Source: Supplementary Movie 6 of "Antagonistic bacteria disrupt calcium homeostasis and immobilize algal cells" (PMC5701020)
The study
The authors study how the bacterium Pseudomonas protegens and compounds it secretes, including the cyclic lipopeptide orfamide A, act on the green alga Chlamydomonas reinhardtii. They also test orfamide A on other flagellate algae.

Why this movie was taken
It is the "before" recording of a before/after pair for one of those other algae, the marine green alga Chlamydomonas sp. SAG 25.89 (identified as CCMP 235), grown in a salt-supplemented medium (32 g/l NaCl). No orfamide A and no bacteria have been added here. About 18 µl of culture (3 million cells per ml) lies as an open drop on a diagnostic glass slide and is filmed in bright field; there is no stain or fluorescent marker. Single panel; dark or bright-rimmed ovals are algal cells at different focal depths. 300 frames; the frame interval is not stated and no clock is printed. Scale bar 100 µm.

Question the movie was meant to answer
How do these cells behave in the untreated drop: do they move, how many, how fast and along what kind of paths?

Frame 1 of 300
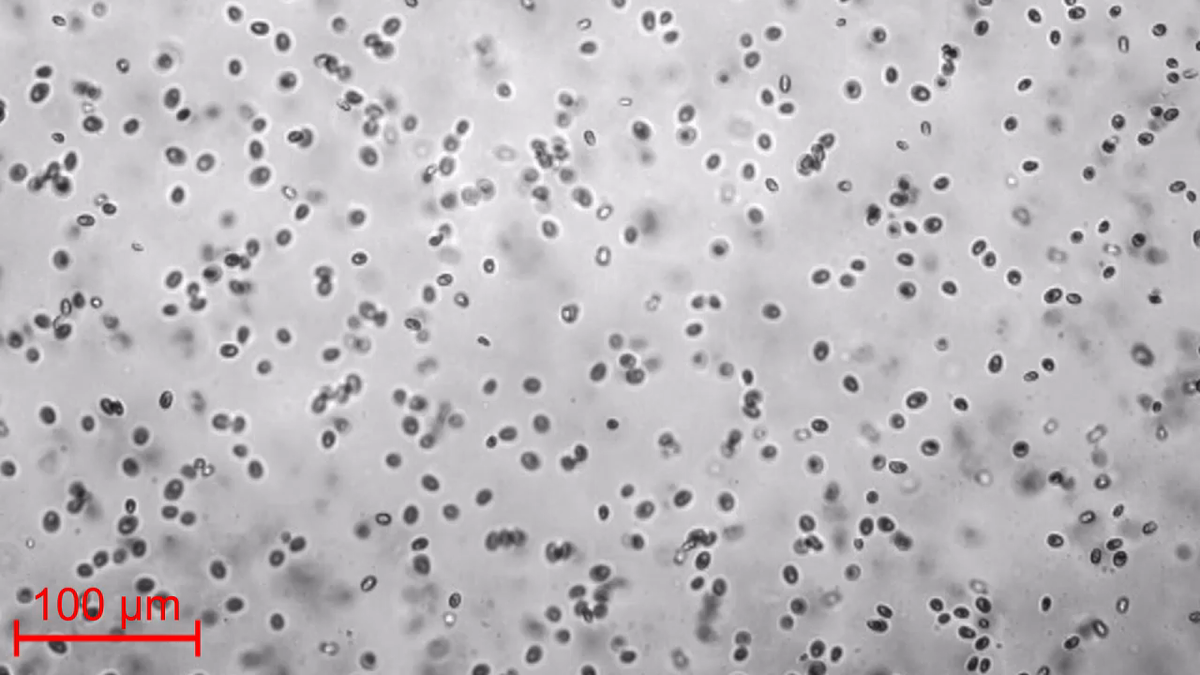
This is a dense, untreated suspension of single-celled marine green algae, each probably carrying two anterior flagella too thin to resolve here. In the relative *C. reinhardtii*, dynein motors bend the flagella in a breaststroke that pulls the cell forward at roughly 100 µm/s while it rotates, giving a helical path. Calcium entering the cell and flagella adjusts that beat, allowing turns and reversals, and strong calcium signals or stress can make cells shed their flagella. This swimming machinery is what orfamide A will challenge in the paired recording, so this drop sets the baseline.

Several hundred cells are in view, mostly smooth ovals about 7–10 µm long, and their dark bodies fit an intact, light-absorbing chloroplast filling much of the cell. They occupy many depths of the open drop, from sharp ovals to blurred shadows, so they have not all settled on the glass. Some touch or overlap in pairs and short groups, which could be recent daughters, loose adhesion or cells stacked at different depths. A few small, pale, bright-centred ovals could be emptied or dying cells, or cells out of focus. One frame cannot show who is swimming; displacement between frames must decide that.

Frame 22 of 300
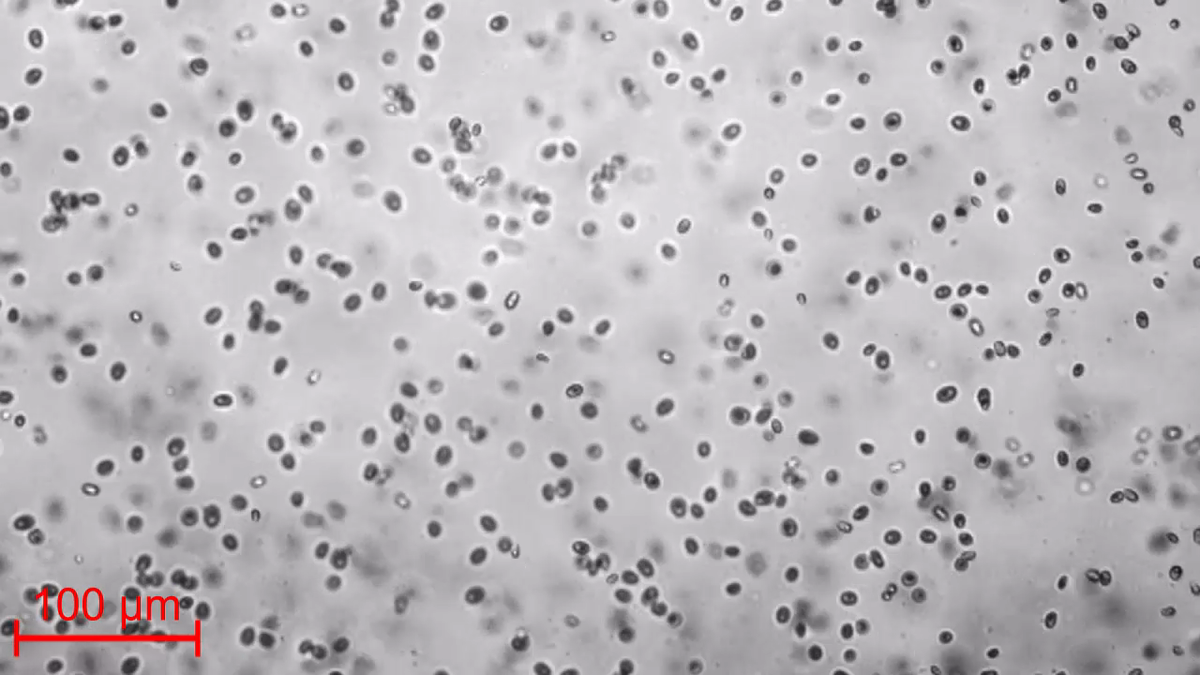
Most of the algae are swimming, with their flagella presumably beating. Once the shared drift is subtracted, well over half of the sharp dark cells move more than about 2.7 µm per frame, and they travel in two ways. Many curl into tight loops roughly 10 µm across, about one body length, taking some seven frames per loop at 4–5 µm per frame. About nine in ten of these turn clockwise as displayed. Others run nearly straight at 5–10 µm per frame, and one bright-centred oval crosses about 235 µm at roughly 11 µm per frame. Loops of constant handedness suggest cells held near a boundary, as known for *E. coli* (PMC4438609), or helices seen end-on; this movie cannot tell which.

A few small, pale ovals give an internal control: they creep together at only about 1 µm per frame, fitting passive carriage by a weak flow, perhaps from evaporation in the open drop. Swimmers head in many directions and several times faster, so neither flow nor Brownian motion explains them. Most groups seen at the start have broken up, favouring brief crossings over firm adhesion. Absolute speed remains unknown, and the frames are unevenly spaced: every third step is about half as long, so per-frame values are averages.

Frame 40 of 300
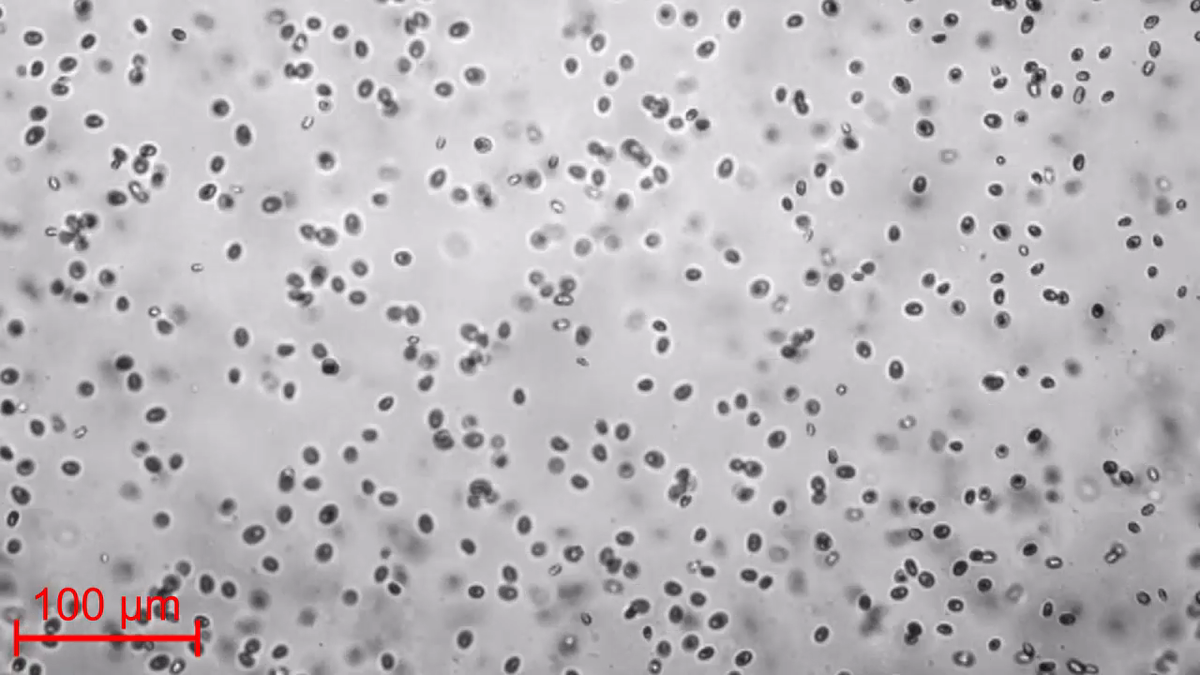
The population keeps swimming steadily, and cell appearance turns out to be a poor guide to motility. On the right side of the field, a pale, bright-centred oval travels roughly 90 µm over 15 frames, about 6 µm per frame, on a nearly straight diagonal, and dark cells make similar runs. My earlier suggestion that pale ovals are probably immotile or emptied therefore does not hold for all of them; this one may look bright because of its depth or orientation. Conversely, a nearby dark, apparently intact cell moves only about 1 µm per frame, so it is probably drifting or beating weakly.

Other dark cells swim hard without getting far. Near the centre, two neighbours each loop clockwise about twice within fifteen frames, their bodies turning with the path, while the loops creep with the drift. Straight runs suggest a balanced flagellar beat, whereas the loops need a persistent turning bias, perhaps from unequal flagella, axial rotation or a nearby surface. Looking only at displacement over many frames would mistake these cells for drifters.

Dark cells briefly line up in a column and then disperse, again favouring independent crossings over adhesion. Similar numbers remain in view, with no sign of widespread immobilization.

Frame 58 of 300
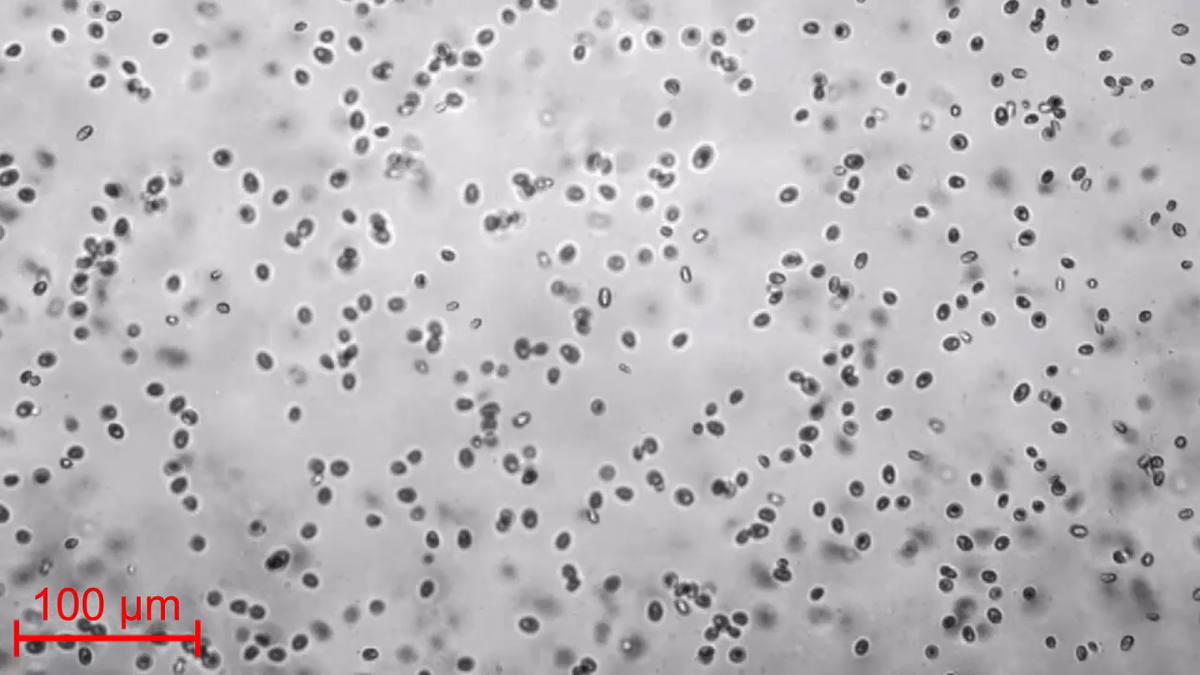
The culture remains mostly motile, but it also contains a non-swimming minority, now more clearly seen among dark, intact-looking cells. On the right side, at least four such cells move together in nearly the same direction at only about 1–1.5 µm per frame throughout the interval. Independent swimmers would not keep matched headings and speeds, so these cells are probably carried by the weak flow, with flagella absent, resting or beating too feebly to matter. Their dark bodies suggest that the chloroplast persists without effective propulsion. About a quarter of sharp dark cells stay this close to the drift from one frame to the next.

Around them, most neighbours propel themselves. Some run straight at about 5–10 µm per frame, while others keep turning in tight, mostly clockwise loops about a body length wide, so vigorous beating brings them little net progress.

On the left, four cells stay joined in a tight cross for the whole interval, shifting only about 1 µm per frame with the drift while swimmers pass around them. This qualifies my emphasis on brief crossings: these four are probably adherent, or sibling cells not yet separated. Immotility or clumping in the paired recording must therefore exceed this untreated background.

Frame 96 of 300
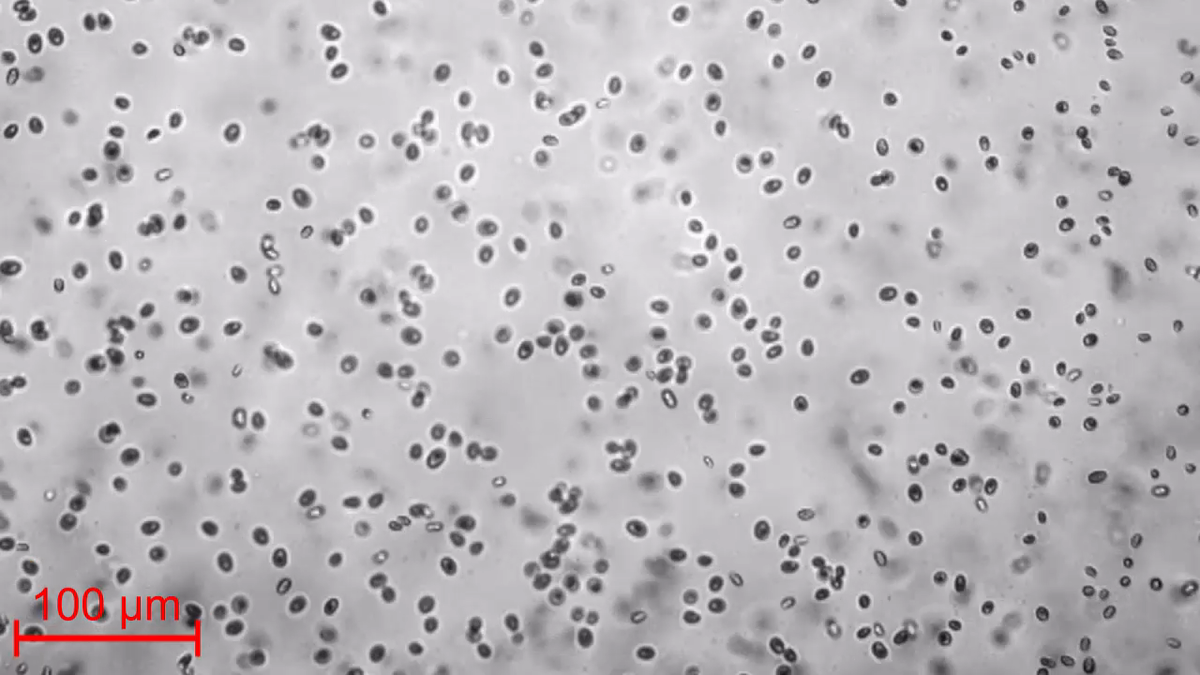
The algae keep swimming mostly as independent individuals, but their most persistent group shows real, reversible contact. The four joined cells on the left remain recognisable until about frame 74. Other cells then crowd around them, giving perhaps ten by frames 83–90, before the crowd opens into pairs and singles by about frame 96. Contact this long is unlikely to be a chance crossing, whereas most of the later arrivals were probably passing or briefly held. Weak adhesion through flagella or mucilage, or siblings not yet separated, would fit.

The group, before it loosens, and small pale ovals beside it apparently share a drift, carrying them toward the lower edge at roughly 1.5–3.5 µm per frame until frame 83, then slightly back. This common reversal fits unsteady flow in the open drop, or a small shift of drop or stage, better than coordinated steering. Background motion can therefore exceed my earlier estimate and should be subtracted from swimming speeds.

After that subtraction, about two thirds of sharp dark cells still move more than 2.7 µm per frame, either looping tightly or running straight at about 5–10 µm per frame. Motility thus appears sustained, with similar numbers in view and no general arrest or settling.

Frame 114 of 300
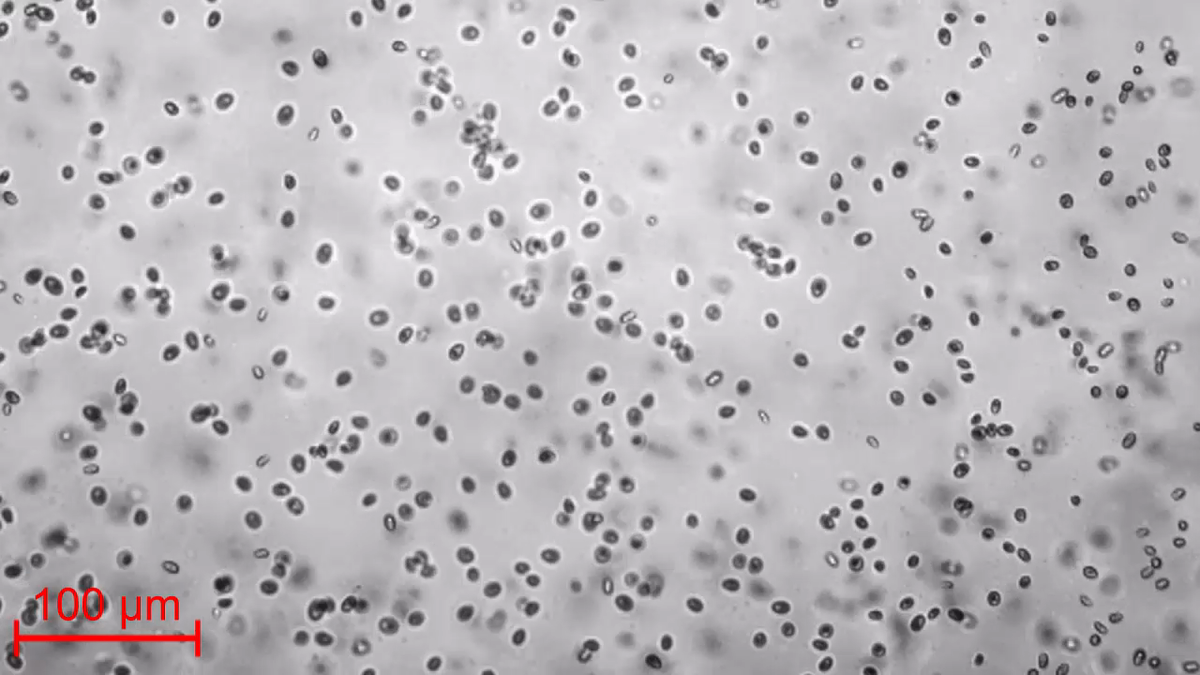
The algae keep cruising, and two cells now separate propulsion from drift clearly. On the left, a pale, bright-centred oval crosses about 125 µm in 18 frames, roughly 7 µm per frame, on a nearly straight, gently bending path. A second pale oval moves broadly the same way at about 5 µm per frame.

Meanwhile, another pale oval and a smaller bright-centred particle nearby travel together toward the upper edge at only about 2 µm per frame, probably carried by the medium. Subtracting that drift makes the first swimmer's path straighter and slightly faster, so its bend may owe more to flow than to steering. Its steady progress fits a sustained, balanced flagellar beat; two matching headings are too few to infer phototaxis.

The drift now opposes the earlier carriage toward the lower edge, supporting unsteady flow or a stage shift. Loose groups still open while others appear elsewhere, fitting transient crossings. Dark cells swim too: some run straight as fast as the pale ovals, while others circle in tight, mostly clockwise loops that drift along as a whole. No general arrest is evident.

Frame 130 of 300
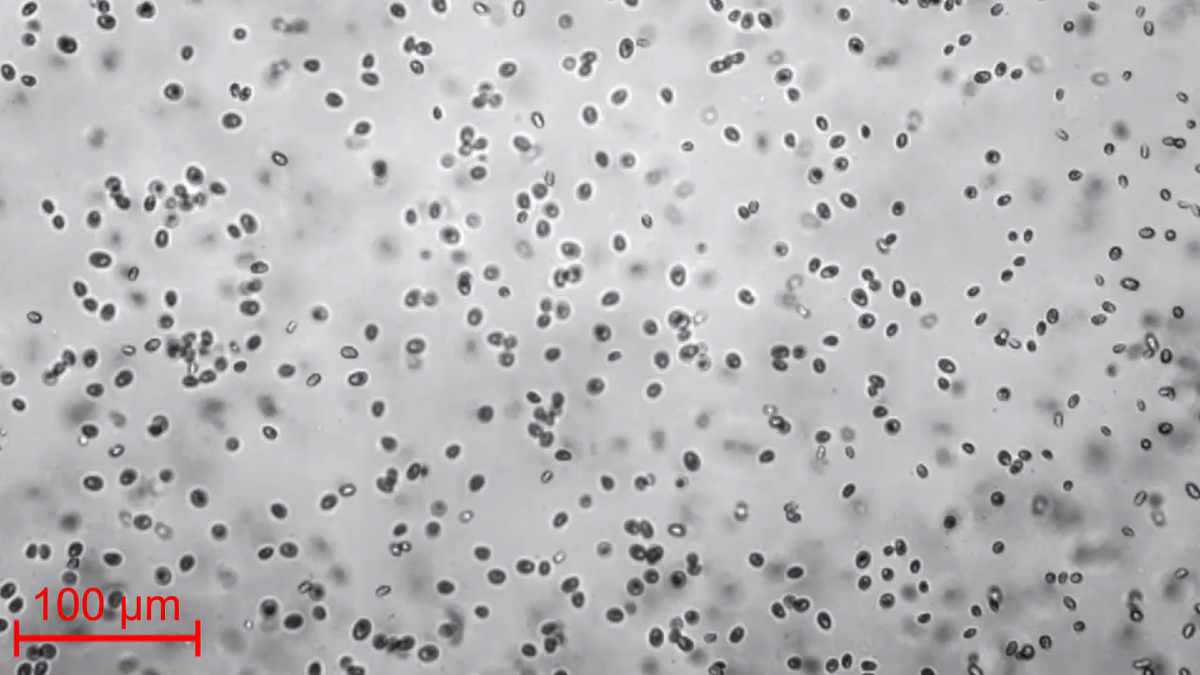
Swimming continues, but some algae now seem to move as a group. On the left, a knot of about five or six cells advances toward the right at roughly 3 µm per frame. A smaller cluster approaches from above, and by frame 125 the two have met as a crowd of perhaps eight to ten that is still together at frame 130. Nearby, a pale oval and a bright particle creep the same way at only about 1 µm per frame, probably marking the drift, whose direction has changed again. The field as a whole drifts at about 1.7 µm per frame, so flow probably explains only part of the knot's travel.

Both clusters keep a recognisable core as they approach, so their cells are probably loosely held, perhaps by flagella or shared mucilage, while some members may still beat. Mating-type agglutination, known in *C. reinhardtii*, is possible but untested here.

Elsewhere, dark singles circle in tight, mostly clockwise loops or run straight at about 6–9 µm per frame, and the knot above centre loosens into smaller groups, so motility persists without general clumping.

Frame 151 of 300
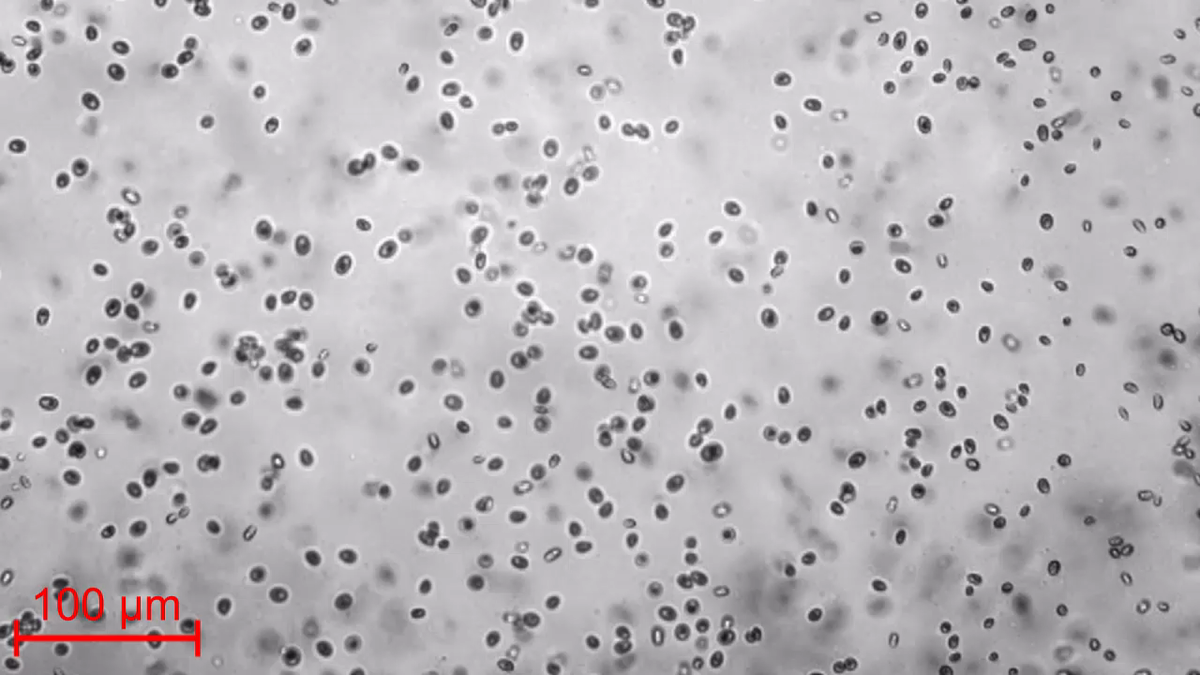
The algae keep swimming, and the crowd that had gathered slowly comes apart. The left-hand crowd stretches into a loose row by about frame 142, and by frame 151 it remains only as a few neighbouring small clumps. Its centre advances about 1.5 µm per frame, roughly half its earlier pace and close to background drift, which weakens my suggestion that a cohesive group was propelling itself. Contact nevertheless outlasts a chance crossing, because a core stays together for more than ten frames and the leftover clumps still touch.

Just right of centre, five or six cells gather into a short row around frames 137–141 and then scatter. One large dark member travels steadily toward the lower edge at about 3.5 µm per frame from frames 141 to 151 while its neighbours separate from it. Frame by frame, several of these cells curve and turn on their own paths, so they are independent swimmers that briefly meet.

Both kinds of group therefore coexist: weakly attached clusters that mostly drift, and chance gatherings of beating cells. Across the field many dark cells keep looping, mostly clockwise, and others run straight at about 6–10 µm per frame. Similar numbers remain in view, with no sign of general arrest.

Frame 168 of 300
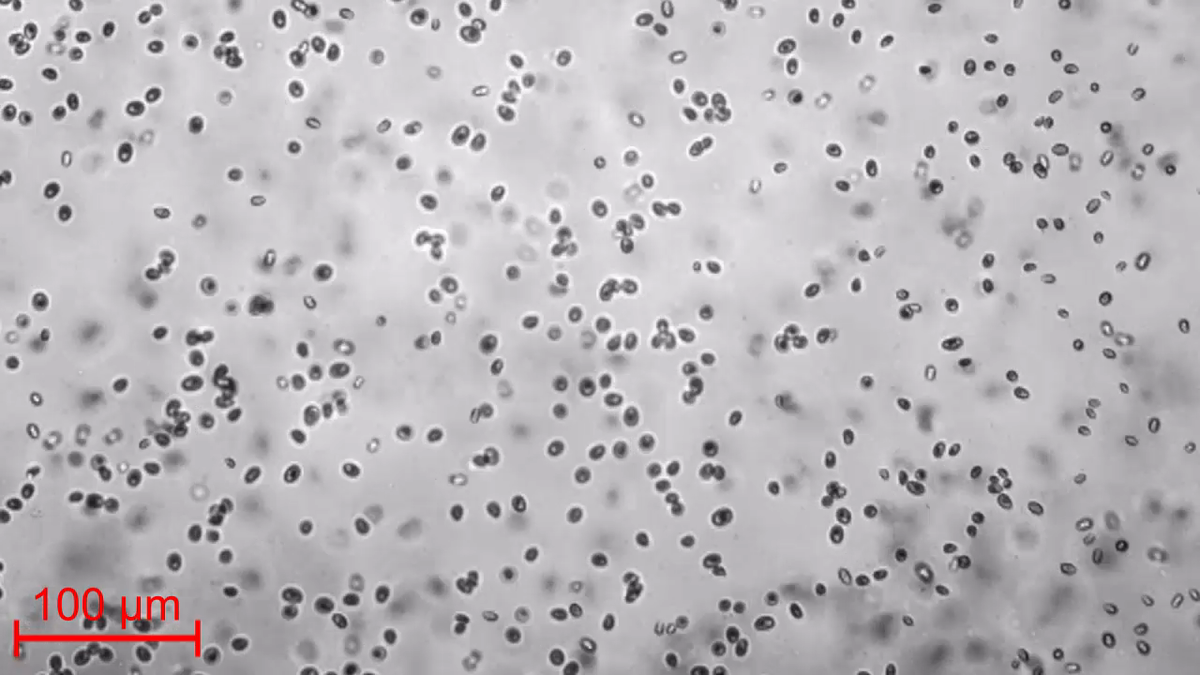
The algae remain motile and mostly independent, although small groups vary in how long they last. At left, a diagonal chain of about eight cells at frame 154 has largely dispersed by 157. A nearby crowd tightens around frames 162–165, then opens into separate cells by 168 as new groups form beside it. This turnover again fits swimmers crossing or touching briefly at different depths.

Near the upper edge, just right of centre, the same four or five cells stay pressed together from frame 151 to about 167 and then open out. They move toward the lower edge at roughly 3 µm per frame, while single cells come alongside and leave, so this is lasting but reversible contact. A bright particle and a defocused pale ring at left drift right at only about 0.9 µm per frame, and the field's typical drift is about 2.3. The group may therefore contain beating members, but local flow could also differ.

Other dark cells beat hard while gaining little ground, circling in mostly clockwise loops about a body length wide; others run straight at roughly 5–11 µm per frame. Numbers in view stay similar, so untreated motility continues without general arrest.

